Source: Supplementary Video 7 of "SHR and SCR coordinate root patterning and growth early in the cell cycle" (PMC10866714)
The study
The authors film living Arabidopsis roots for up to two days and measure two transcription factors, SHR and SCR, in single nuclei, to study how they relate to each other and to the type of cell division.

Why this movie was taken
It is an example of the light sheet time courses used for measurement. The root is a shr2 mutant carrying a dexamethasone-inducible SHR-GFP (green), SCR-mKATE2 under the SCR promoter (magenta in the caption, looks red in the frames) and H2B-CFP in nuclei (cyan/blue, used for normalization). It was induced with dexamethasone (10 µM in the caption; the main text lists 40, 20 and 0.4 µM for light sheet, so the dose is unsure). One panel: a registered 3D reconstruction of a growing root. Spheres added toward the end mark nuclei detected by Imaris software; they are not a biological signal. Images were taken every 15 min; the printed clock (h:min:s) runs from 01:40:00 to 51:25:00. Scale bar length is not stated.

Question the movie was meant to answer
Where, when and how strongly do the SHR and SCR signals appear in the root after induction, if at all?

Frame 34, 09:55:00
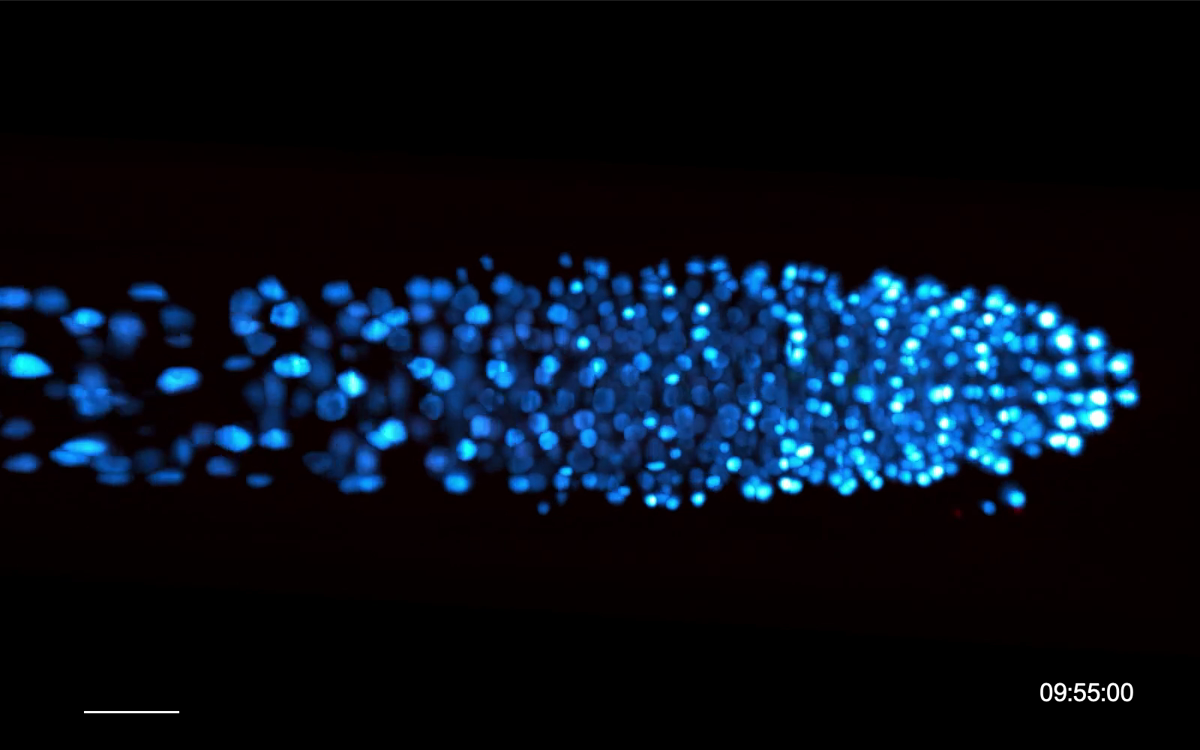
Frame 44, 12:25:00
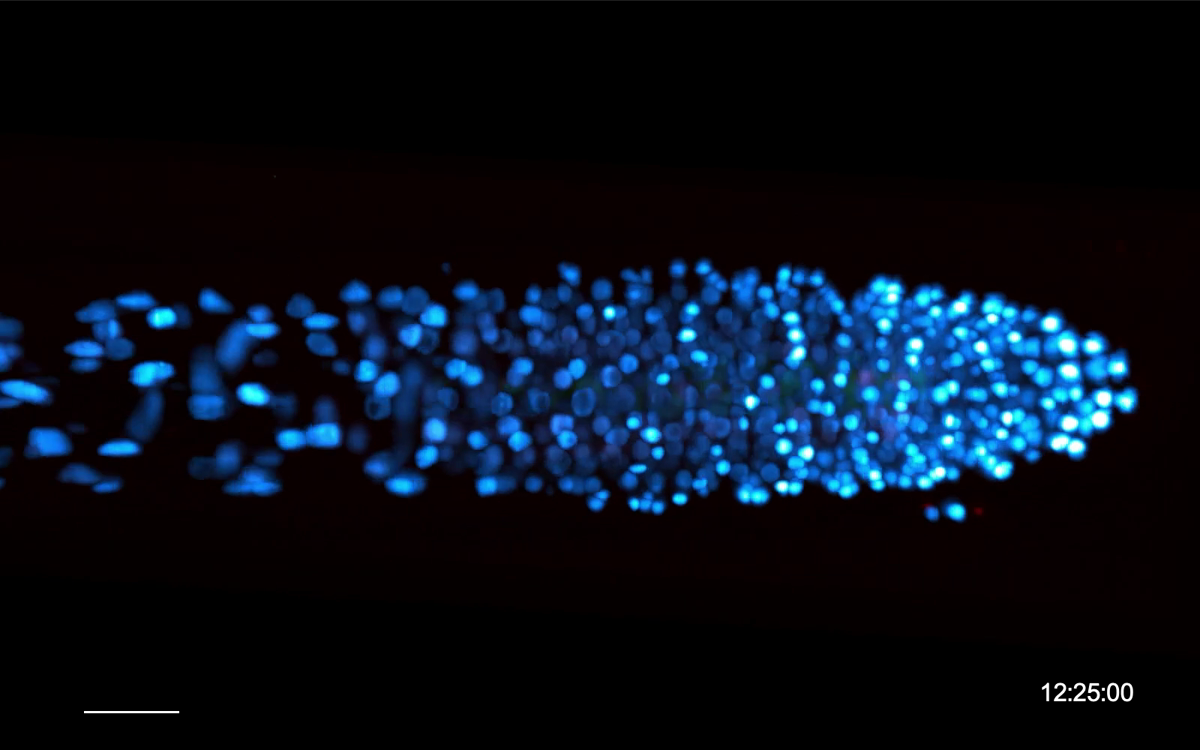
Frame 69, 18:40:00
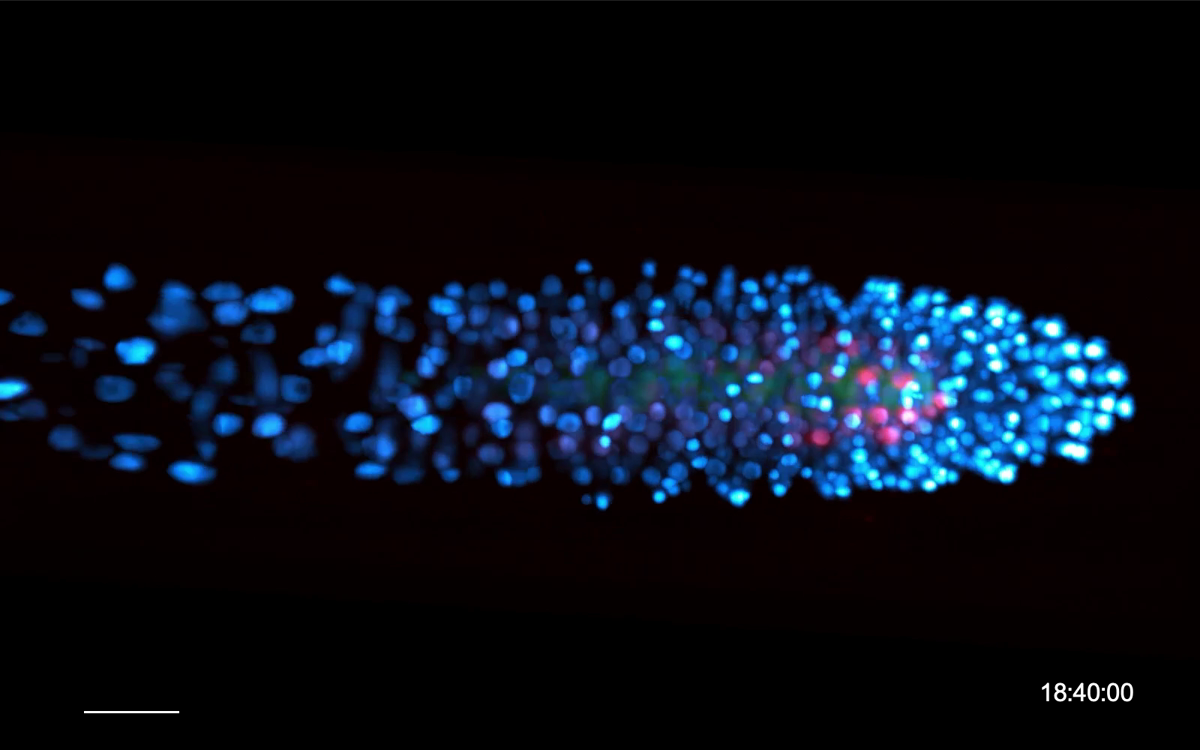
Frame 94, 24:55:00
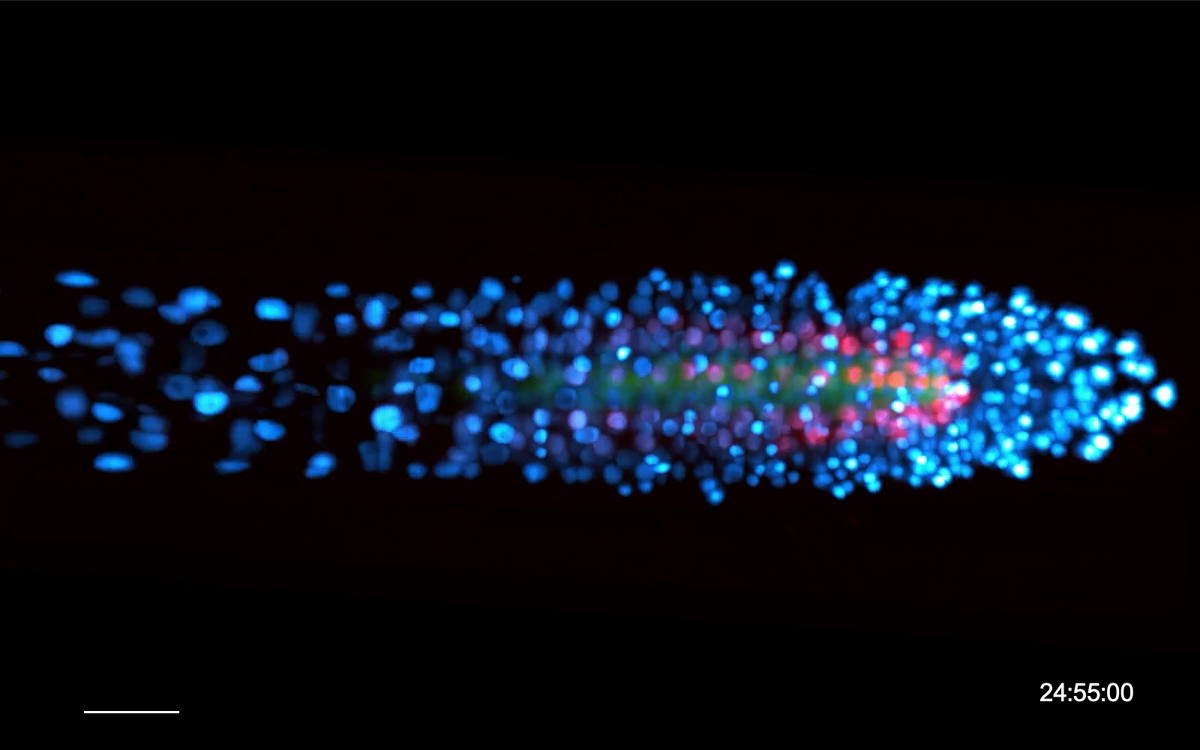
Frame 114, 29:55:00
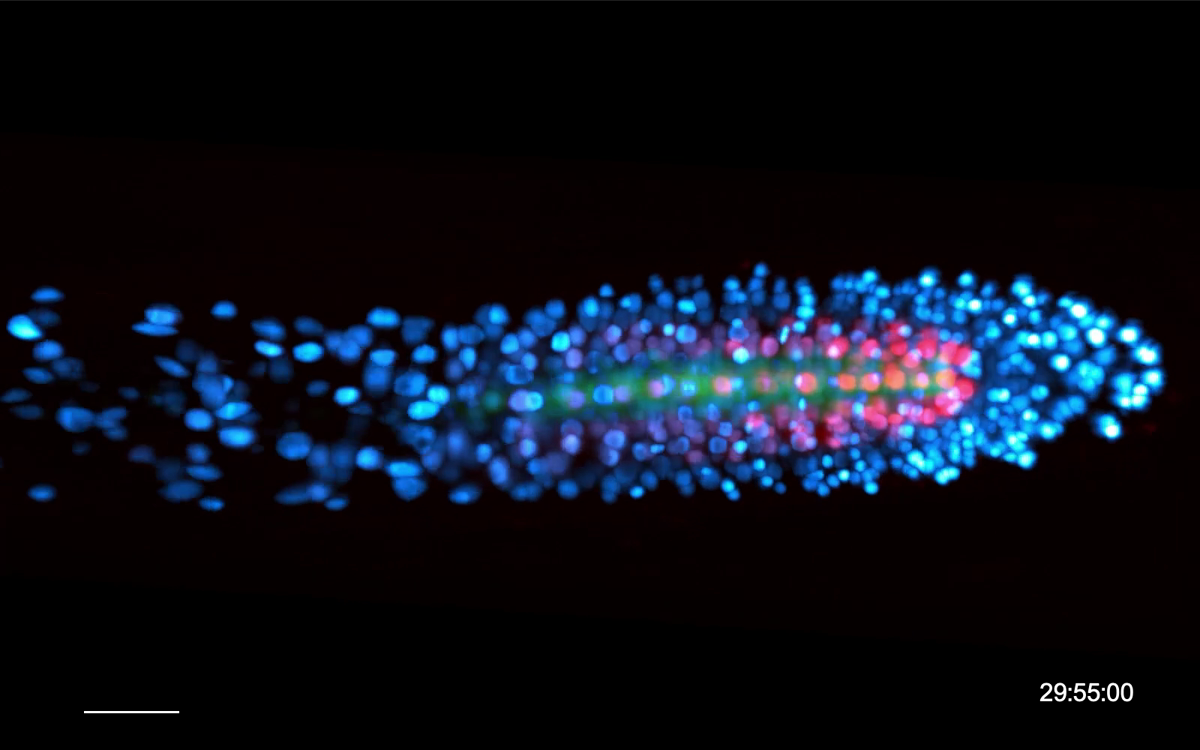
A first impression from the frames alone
SCR rises first and most strongly near the niche, although SHR-GFP is most conspicuous in the mid-meristem stele. Seen: from about 14 h, SCR-mKATE2 is strongest in a cluster near the niche, while the SHR-GFP band is most evident farther shootward, beside ground tissue nuclei that carry only weak SCR. Known: SHR moves from stele to adjacent ground tissue and activates SCR. Inference: SHR abundance in the stele does not alone set the SCR response. Older ground tissue may receive less SHR, be less competent, or dilute and lose SCR faster. H2B-CFP and SCR overlying the niche could hide GFP there and create part of the mismatch.

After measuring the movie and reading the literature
SHR and SCR both peak near stem cells
After SHR is switched on in the root, SCR becomes strongest beside the stem cell niche, and the apparent mid-root SHR peak disappears once the overlying nuclear stain is subtracted, although whether equal SHR gives equal SCR at every position was not tested.

The test that would settle this, comparing SCR at matched ground tissue SHR in one root, could not be run on these compressed videos. ED Fig. 5, which shows this line, was not opened.

SHR is made in the stele, moves into the neighbouring ground tissue and switches on SCR. The first reader saw SCR strongest beside the niche while SHR looked brightest farther up, and inferred that stele SHR alone does not set the SCR response.

SCR. It is brighter near the niche than in mid-meristem in 7 of 7 sampled frames of this root, and in the median-slice movie, possibly the same root. It does not clearly start first there: threshold is crossed at nearly the same time along much of the ground tissue, and the rise is then steeper near the niche.

SHR. In the composite, green is easiest to see shootward. After subtracting the colour due to CFP, the stele maximum lies near the niche in 7 of 7 sampled frames, though by frame 103 the profile is nearly flat over the rootward part. Median slices, free of overlying nuclei, show SHR first and strongest just above the niche. From about 30 h the maximum moves shootward in both movies, so a real mismatch does appear, but after the stated frames. That CFP overlay caused the earlier impression is my inference.

Ground tissue SHR. It was not measurable in this root. In a confocal movie of another root it falls about 3-7 fold away from the stele tip in 6 of 6 usable frames, though not smoothly. The paper plots the same direction over five cell positions, about two-fold, in 211 cells from 8 roots. The review file says ground tissue SHR rises fastest where stele SHR is highest.

Against my reading, SCR per stele SHR is about 2-5 fold higher near the niche in frames 55-95, though not at frame 45. A steep SCR response could explain this; the paper's fit over time has a Hill coefficient of 5.55, but nobody here tested it over position. Competence, delivery or SCR loss remain possible contributors.

The premise, early SHR greatest in mid-meristem, is therefore mostly a display effect over a gradient that the source paper already shows. The general statement that stele SHR does not alone set SCR is neither proved nor excluded. What is left as new is a small open question for the per-nucleus light sheet data.

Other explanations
1. Competence: niche-proximal ground tissue makes more SCR per unit nuclear SHR (about 15%). For: 2-5 fold higher SCR per stele SHR in frames 55-95. Against: no difference at frame 45; ground tissue SHR itself falls along this axis in MOESM9 and ED Fig. 1d. Not tested at matched SHR.
2. Reduced delivery of SHR to older ground tissue as the main cause (about 7%). For: MOESM9 flank falls while its stele is near uniform, but that stele is saturated. Also the late shootward stele maximum while SCR stays niche-high. Against: unsaturated stele SHR falls shootward during the stated window.
3. Dilution or faster SCR loss in older cells (about 3% as main cause). Not tested.
4. Bleed-through as the cause of the SCR gradient: unlikely; red lies in discrete nuclei in rows flanking the stele. Root cap dots in red are saturated CFP display overflow.

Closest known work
PMC10866714 (source paper, opened in part: checks with figures, supplement and review file): the nearest known result. Same: ground tissue SHR by position, stele SHR tracking ground tissue SHR rate, images of SCR strongest near the niche. Differs: no matched-SHR comparison by position found. Left as new: only the unproven excess of SCR per stele SHR near the niche, and the late shootward spread of the stele maximum in one or two movies.
PMC4946880 (Clark et al. 2016, opened by keyword passages): SHR movement and SCR-dependent retention; no longitudinal comparison in the passages read.
PMC12640907, PMC3841101, PMC7349898: search results only, not opened.

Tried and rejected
First stele profile used rows off the root axis; redone. A full-array unmixing ran out of memory. MOESM9 stele GFP is saturated, so it served for the flank only; its frame 18 had a poor stele mask and is ignored. Whether MOESM14 and the main movie are one root was not settled. MOESM12 could not test the claim. 8-bit, contrast-scaled video cannot give per-nucleus SHR/SCR ratios. ED Fig. 5 could not be opened for lack of calls.

